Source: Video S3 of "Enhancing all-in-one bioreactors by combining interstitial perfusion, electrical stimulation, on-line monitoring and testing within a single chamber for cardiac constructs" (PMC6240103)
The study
The authors build a transparent culture chamber with two glass windows and stainless steel electrodes. It holds a collagen sponge (about 8 mm wide, 2 mm thick) seeded with neonatal rat heart cells in Matrigel, and can give back-and-forth medium perfusion, electrical pulses, or both.

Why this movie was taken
It is part of the test of whether constructs of neonatal rat cardiomyocytes can be watched during culture without interrupting it. The images are greyscale; clips carry a culture-day label (the first is DAY 4), and the text gives the period as day 4 to day 7. The culture condition, the microscope, any dye used for this movie, the frame interval and the playback speed are not stated. A scale bar is printed in the last frame, but its value is hard to read (possibly 200 µm). Different clips may show different fields of view.

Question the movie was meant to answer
Does the construct move on the days shown, and is any movement the same or different from day to day?

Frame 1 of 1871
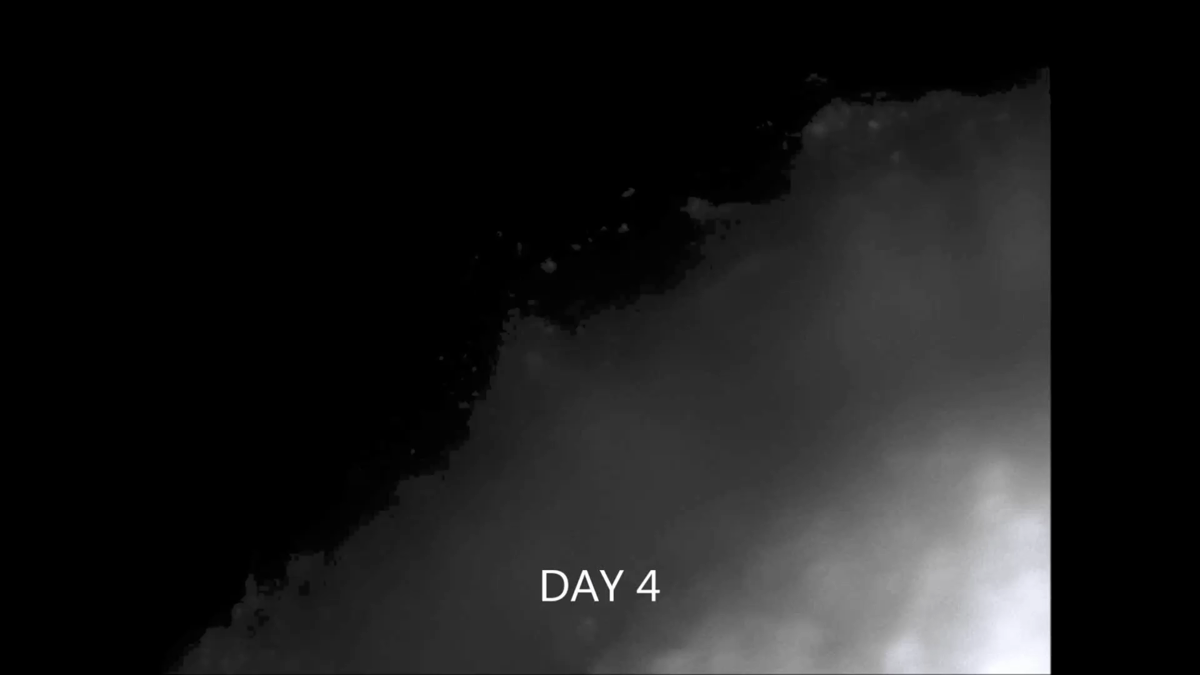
The construct is a small piece of engineered heart muscle: neonatal rat heart cells, cardiomyocytes most likely mixed with fibroblasts and other non-muscle cells, held by Matrigel in the pores of a collagen sponge. In such cultures generally, a cardiomyocyte fires an action potential, calcium enters and triggers release from the sarcoplasmic reticulum, and sarcomeres shorten. Gap junctions pass the excitation to neighbours, while adhesions transmit force to the collagen, so a connected group of cells can tug the sponge and let it recoil. In collagen/Matrigel heart tissue the cells are still oval at day 3 and build myofibrils and cell-cell junctions over about a week [PMC3829928], so the movie covers the period when coupling is being rebuilt.

At day 4 the construct occupies one side of the field; its jagged outline here is a video-encoding effect, because the tissue fades gradually at its edge. Small rounded bodies on and just beyond the margin could be cells, clusters or matrix fragments. The interior is hazy because the construct is thick. The contrast source is not stated; a companion movie in the same chamber is labelled calcein AM, a live-cell dye, so this is probably similar and would report living cells, not calcium. One frame cannot show beating; rhythmic displacement of the margin would be the evidence, though perfusion or pacing could also drive or shape it.

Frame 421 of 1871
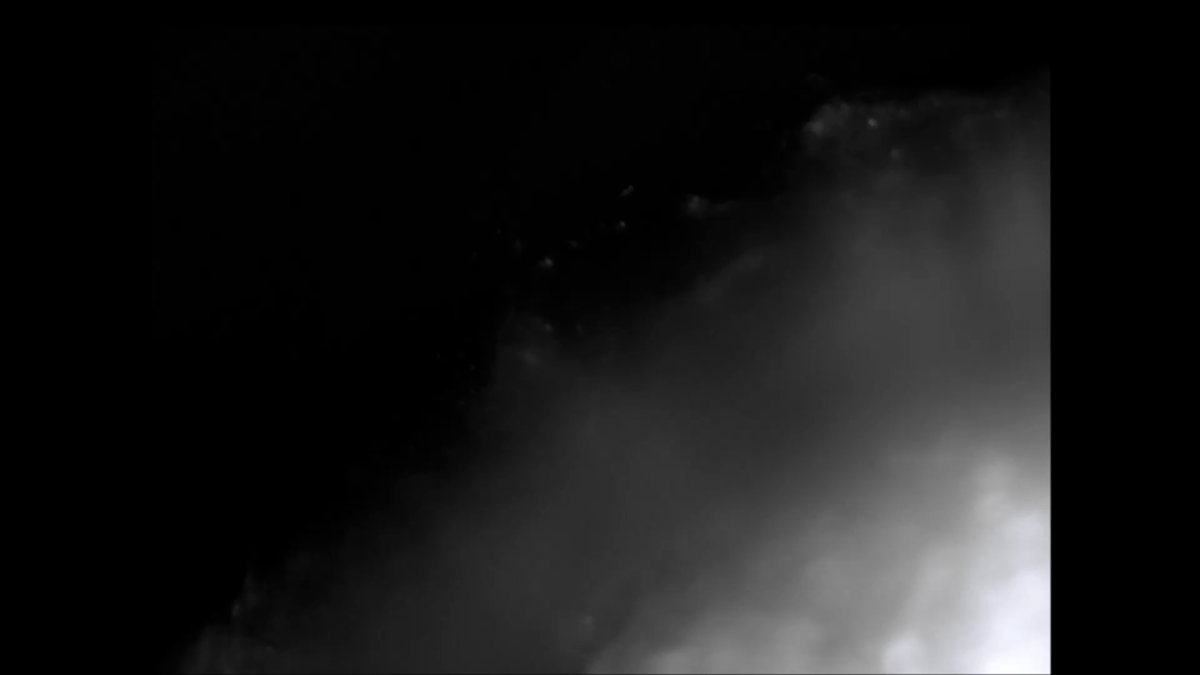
The day 4 construct is already moving rhythmically, in small twitch-like shifts. About thirty times in this interval the bodies along the margin jump a short way toward the interior and fall back to the same resting place. The shift is at most about half the width of a small body, roughly 0.2-0.5% of the field width, so it is easily missed by eye. Bodies far apart along the margin move in nearly perfect step, which probably means that coupled cardiomyocytes contract together and the collagen recoils.

The excursions come about every 8-9 frames for much of the time, close to the limit of what the sampling resolves, so regularity and true rate remain uncertain. One part of the margin moves several times farther than the part at the opposite end of the field, as expected if pull or stiffness differs locally and not if the whole sample shifts. The bodies just outside the visible edge move with it, so they are probably anchored to dim collagen or Matrigel. There is no net compaction or drift: the margin ends within about 1% of the field width of its start. A fluid pulse could still contribute to motion this small.

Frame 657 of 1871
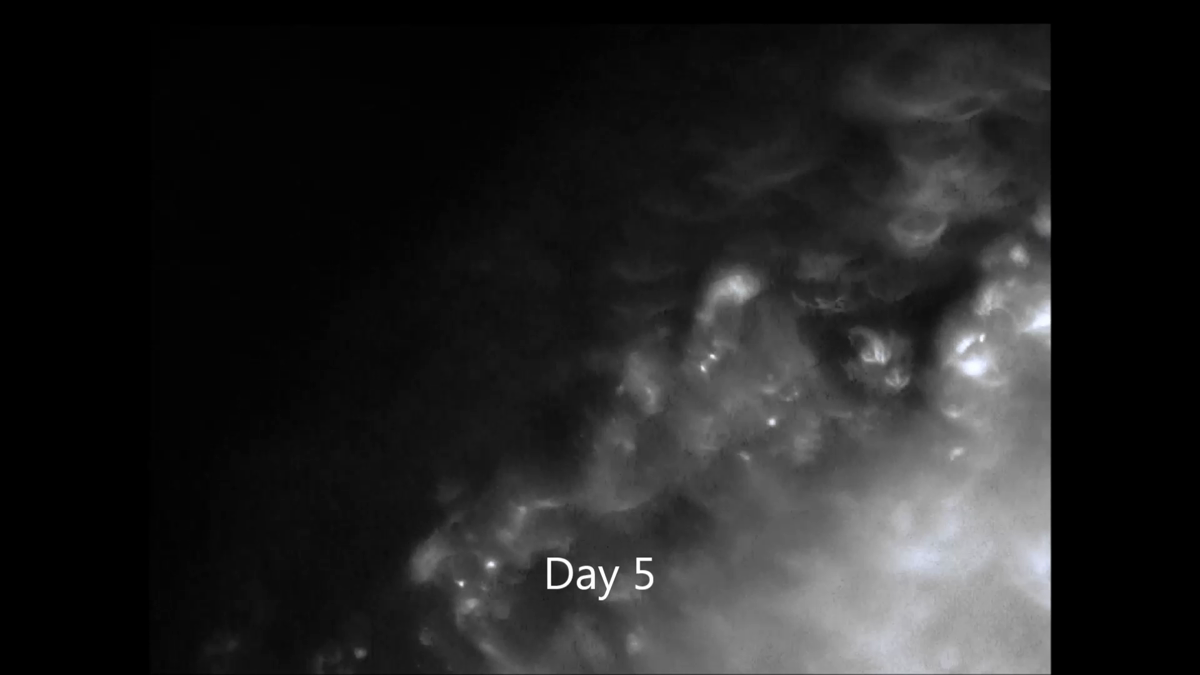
By day 5 the construct beats visibly and regularly, making about a dozen inward shifts at one per 17 frames or so. Each beat carries the lobed margin toward the interior within a few frames, then lets it relax outward more slowly to the same rest position. A fast pull and slower recovery are what cardiomyocyte shortening followed by elastic recoil of the collagen would produce.

The movement is not rigid. In each beat the deep tissue travels about 40% farther than the margin, the bodies in the dark pore-like gap somewhat less than the margin, and the hazy material beyond the gap only about half as far. The tissue is therefore stretching around a pulling interior, which is hard to explain by the whole sample sliding, although depth differences and perfusion-driven bending could contribute.

The margin's excursion, about 3% of the field width, is several times the day 4 shift, and the beats look slower if the clips play at the same speed. Better-coupled, stronger cells would fit, since connexin43 rises between days 3 and 7 in similar tissue [PMC3829928]. However, this is another field with sharper focus, so stronger contraction is only a guess.

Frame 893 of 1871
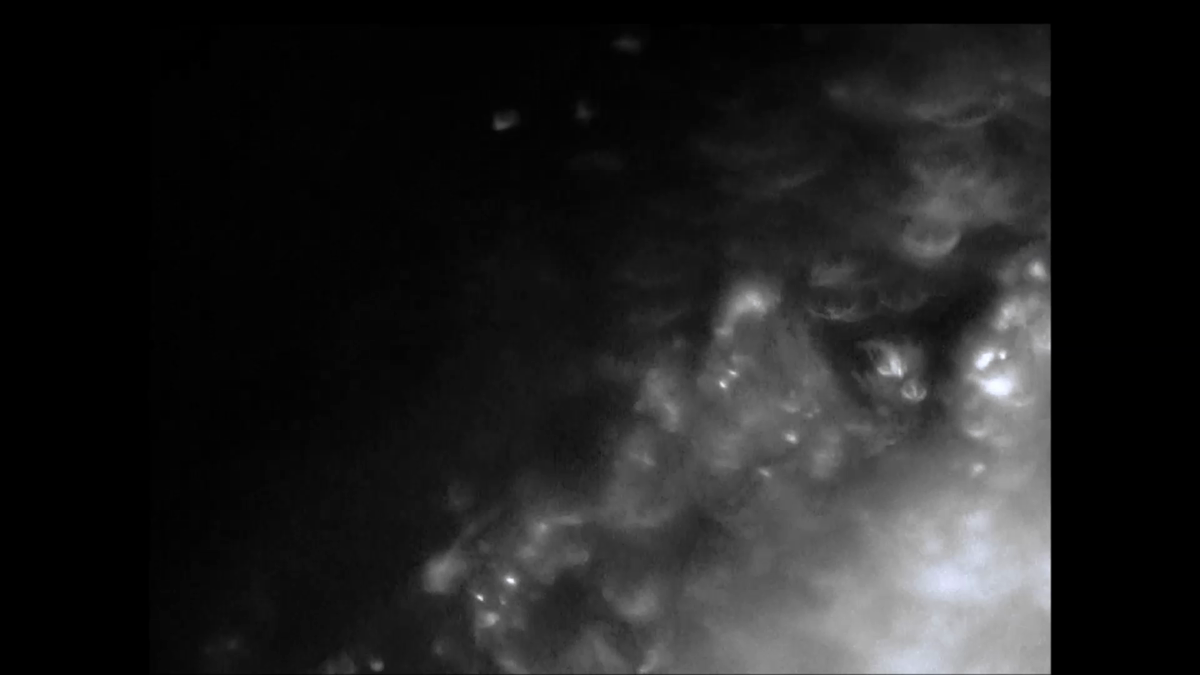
The day 5 construct keeps beating without a break, adding about thirteen more inward pulls at the same interval of roughly 17 frames. Each time the margin, its bodies and the deep mass move along the same line toward the interior and relax to almost the same rest position, drifting by only a small fraction of one beat. Such precise recovery means that the collagen stores and returns the work of each contraction, with no progressive compaction of the sponge.

The differences between regions repeat from beat to beat: deep tissue moves most, the margin less, the bodies in the pore less again and the hazy material beyond it least. A stable gradient of this kind supports contraction by cells in the thick interior, with the edge and outlying matrix pulled along. The construct spends about 40% of each cycle more than half-way inward and the rest relaxed. Steady rhythm fits spontaneous pacemaking or electrical pacing, and neither is stated; pulsed flow remains a weaker alternative.

The bodies that appear beyond the construct at the very end belong to the next clip, which is blending in, so nothing has been shed into the medium.

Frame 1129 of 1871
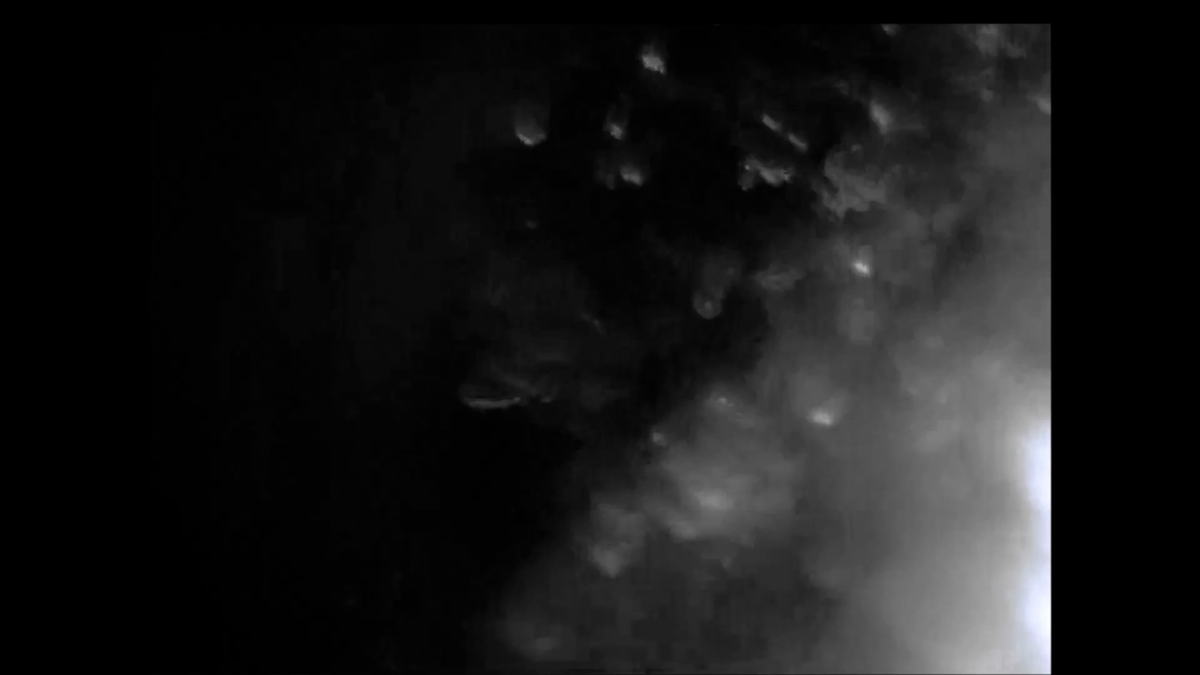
By day 6 the construct beats steadily, with about twelve inward pulls and recoils after the clip begins, one per 16-17 frames. That is almost the day 5 rhythm if both clips play at the same speed. The margin swings by about 4% of the field width, somewhat more than the day 5 margin, but this is another field and the magnification of neither is given, so the difference need not mean stronger contraction.

The outlying bodies move in step with the margin, so they are probably tethered to dim collagen or Matrigel. They travel about three-quarters as far as the margin, and the faint strand farther out about 60% as far. The outlying bodies also move in somewhat different directions, converging on the deep tissue. Convergence and a falling amplitude suggest that coupled cardiomyocytes in the interior pull on a compliant edge, and they argue against the whole sample sliding, although depth differences and perfusion-driven bending could contribute.

Over the first several beats the resting position also creeps inward by roughly a third of one beat's travel, then steadies. Settling of the sample, stage drift or a rise in resting tension could all do this.

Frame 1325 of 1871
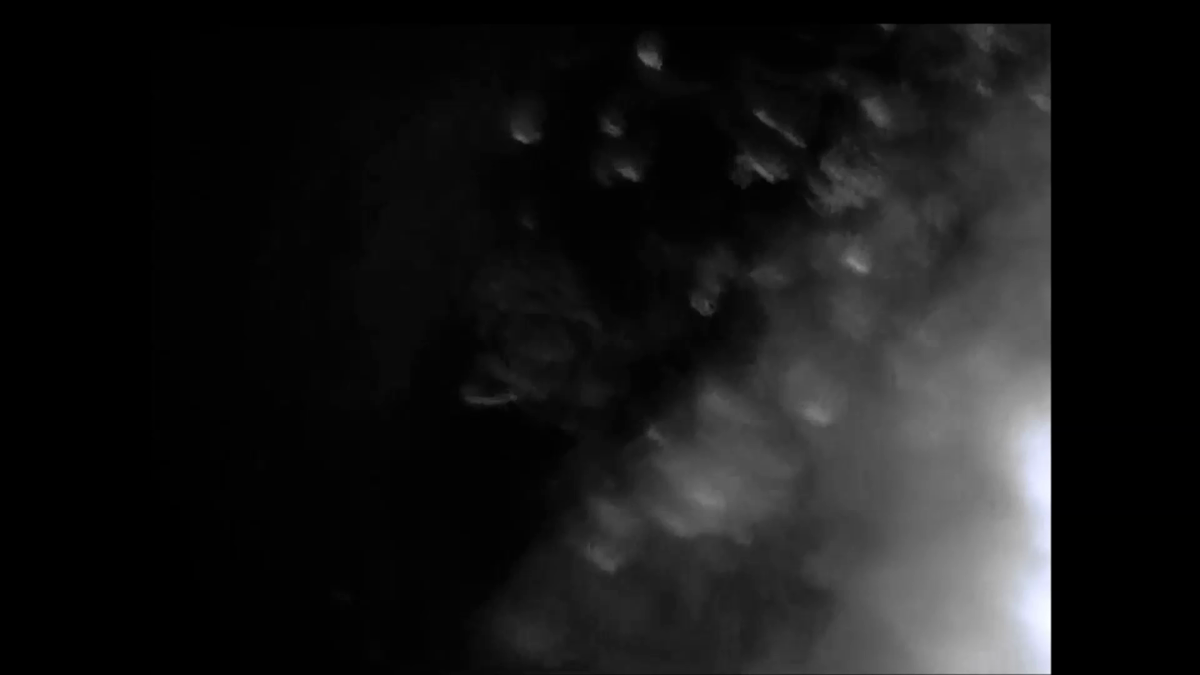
The day 6 construct goes on beating steadily, completing about twelve more contractions at one per 16-17 frames with no long rest. Each pull brings the margin to nearly the same inward end point, stays well inward for about 40% of the cycle and then relaxes more slowly than it rose. The resting position has now stopped creeping, so the tissue has reached a stable balance between pull and elastic recoil.

The margin beside the deep tissue travels about 1.3 times as far as the outlying bodies and about 1.6 times as far as the faint outer strand, unchanged from before. This steady gradient is better explained by the matrix stretching around contracting cells than by the whole sample moving. Regions of the margin far apart reach their inward position together at this sampling, so excitation probably spreads across the field within a small part of one beat, as gap-junction coupling or an external pacing pulse would allow.

Bodies look streaked while moving fast, which is motion blur or frame blending and not a change in cell shape. The even rhythm fits spontaneous or paced beating, and intermittent perfusion is a poorer explanation.

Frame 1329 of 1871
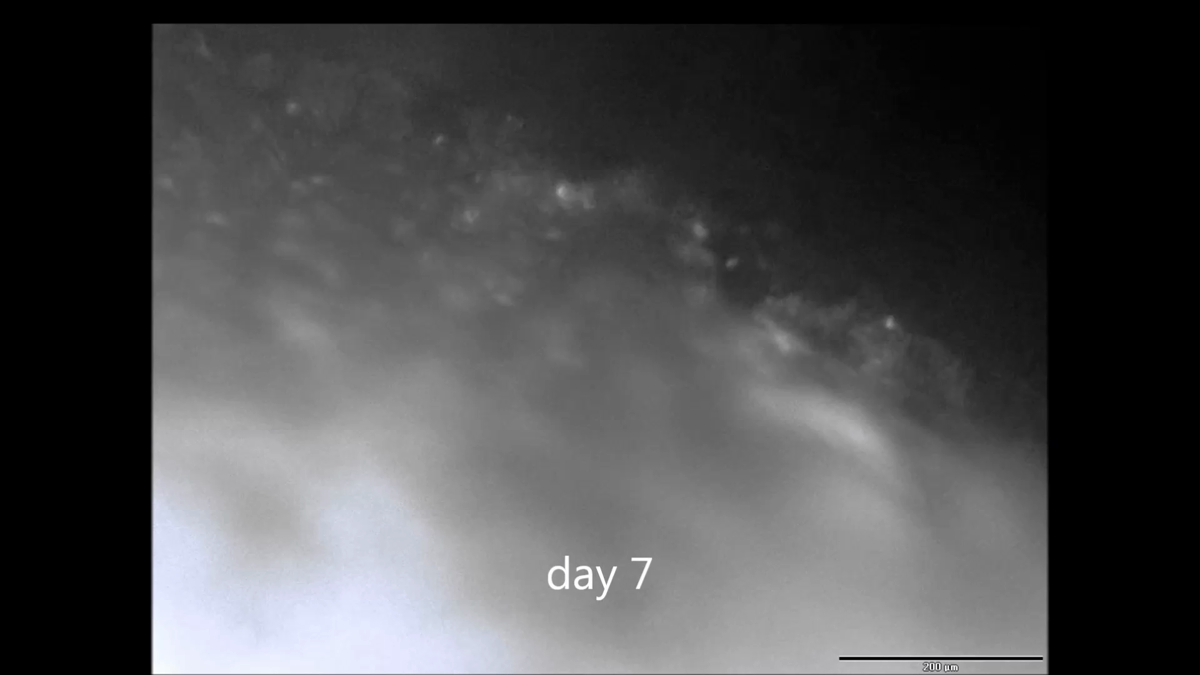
At day 7 the construct is still an intact, thick mass with a broadly curved free margin, but nothing in this interval shows whether it is beating. The footage has cut from day 6 to another field, so the new margin and brighter interior are not evidence of contraction, growth or denser tissue.

The scale bar reads 200 µm, so most of the small bodies along the margin are roughly 8-25 µm across. That fits single rounded heart cells or small clusters, though matrix fragments could be the same size. The elongated structure just inside the edge is well over 100 µm long, so it is probably an out-of-focus collagen wall or fold rather than one cell.

The field spans under a millimetre of a sponge about 8 mm wide, so it samples only local motion. The test is whether the margin again moves inward and recoils.

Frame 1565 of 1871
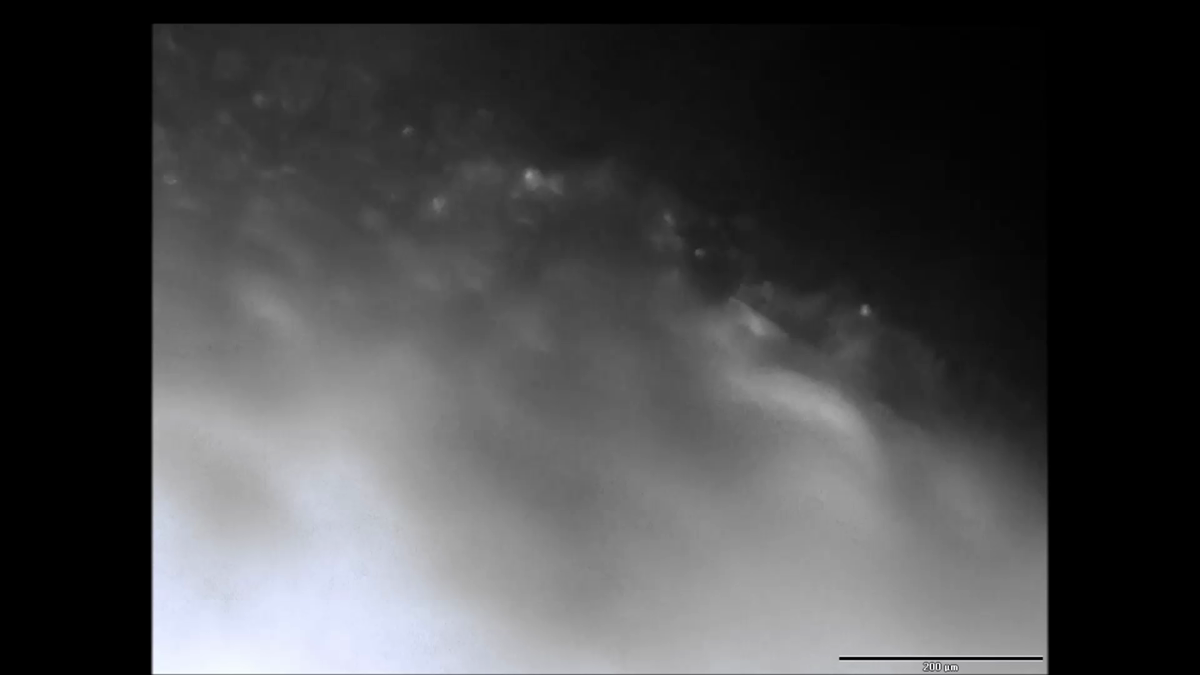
At day 7 the construct is beating throughout, with about twelve inward excursions in this interval, one per 19 frames. That is somewhat slower than on days 5 and 6 if the clips play at the same speed. In each beat the marginal bodies on either side of the dark gap move about 10 µm and the long fold about 15 µm toward the interior, then recoil.

The pull is a real local shortening. Bodies on opposite sides of the field move toward each other as they go inward, closing the distance between them by roughly 2%, then regain their spacing. Coupled cardiomyocytes drawing the collagen together explain this well; stage motion cannot, and a perfusion pulse would have to bend the sponge in just this way.

Beneath the beats the whole field slides slowly one way along the margin, about 30 µm in all at a nearly even pace. Superficial bodies and the fold slide by nearly the same amount, so this is probably the sponge settling, drifting with flow or moving relative to the microscope, not contraction.

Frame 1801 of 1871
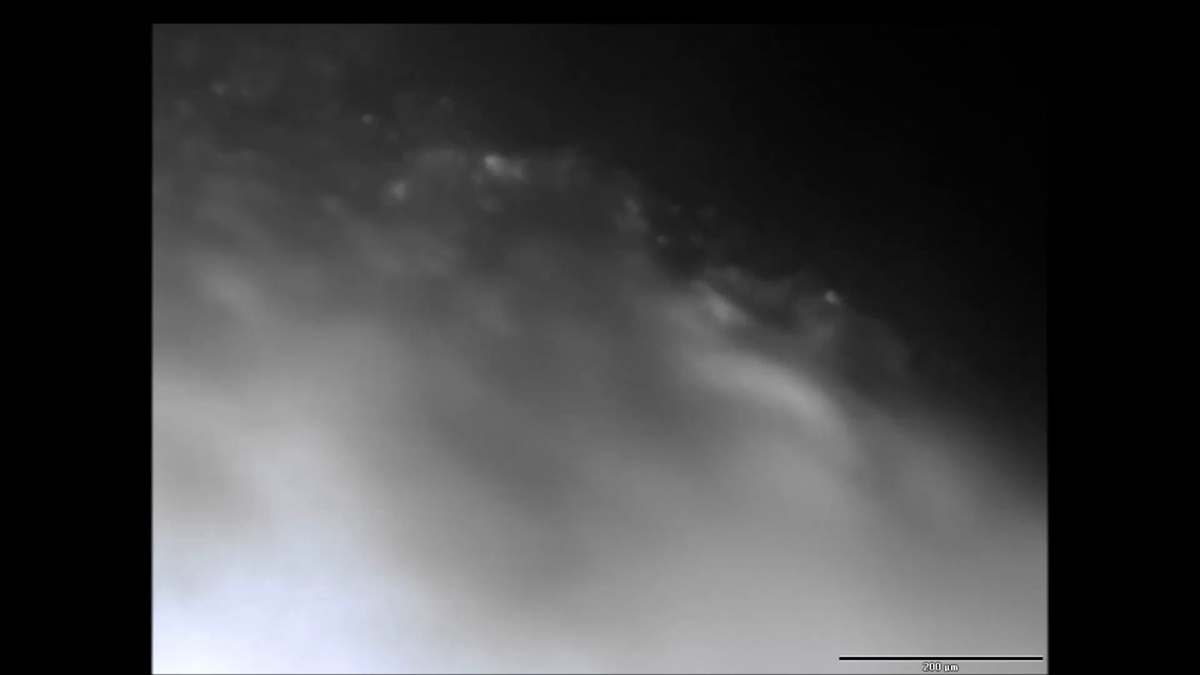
The day 7 construct makes about nine more beats, spaced a little farther apart each time, and then stops. The interval between beats lengthens from about 19 frames earlier to 21-22, while the excursion stays close to 10 µm at the marginal bodies and 15 µm at the fold. In every beat the bodies on either side of the dark gap again converge and separate. After the beat about four-fifths of the way through the interval the tissue relaxes and no further pull follows, although at least two more were due.

A slowing rhythm with little loss of amplitude suggests that excitation is failing to recur, not that the muscle is weakening. Rat engineered heart tissue on fibrin is known to beat in bursts separated by quiet periods [PMC4160570], so a spontaneous pause is plausible; a change in pacing, temperature or light exposure could also do it, and switched-off flow cannot be excluded.

The slow slide along the margin continues at its former pace, another 35-40 µm, through beating and rest alike, so it is independent of contraction and the clip has not simply frozen. Bodies and deep tissue soften, consistent with drift in focus; the dimmer interior does not show cell loss.

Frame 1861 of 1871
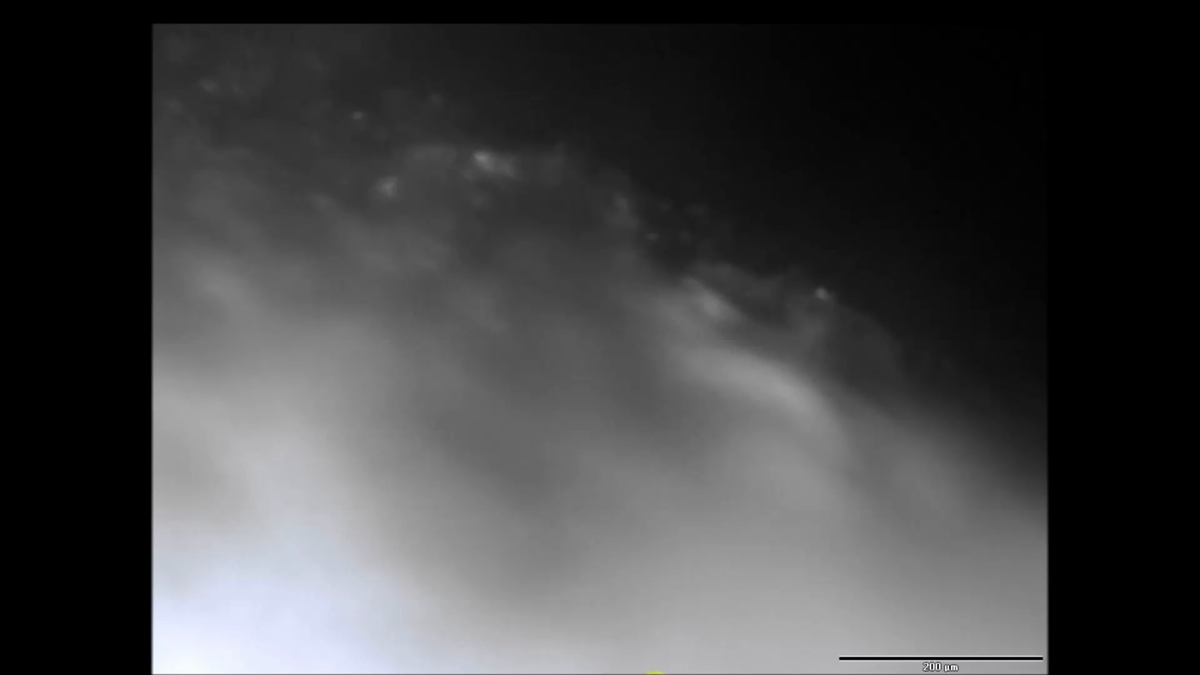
The day 7 construct stays quiet and only slides passively. At the earlier spacing about three beats would fit into this interval, and five since the last one, yet none appears: once the slide is removed, the fold and marginal bodies deviate by less than about 2 µm, against 10-15 µm in a beat. The pause is therefore real for this field and not a matter of twitches missed between views. Whether the cells have stopped firing, are between bursts, or have lost an external stimulus cannot be told from motion alone, and the clip ends before any recovery.

The marginal bodies and the long fold travel about 10 µm along the margin at the same even pace as before. The slide has outlasted the beating, so contraction does not drive it; settling or stage drift still explains it best.

Taken together, the construct twitches slightly at day 4, beats strongly and regularly on days 5 and 6, and at day 7 beats with smaller excursions that slow and then stop. Different fields and unknown perfusion, pacing and playback speed prevent any conclusion that contraction itself strengthened or weakened.

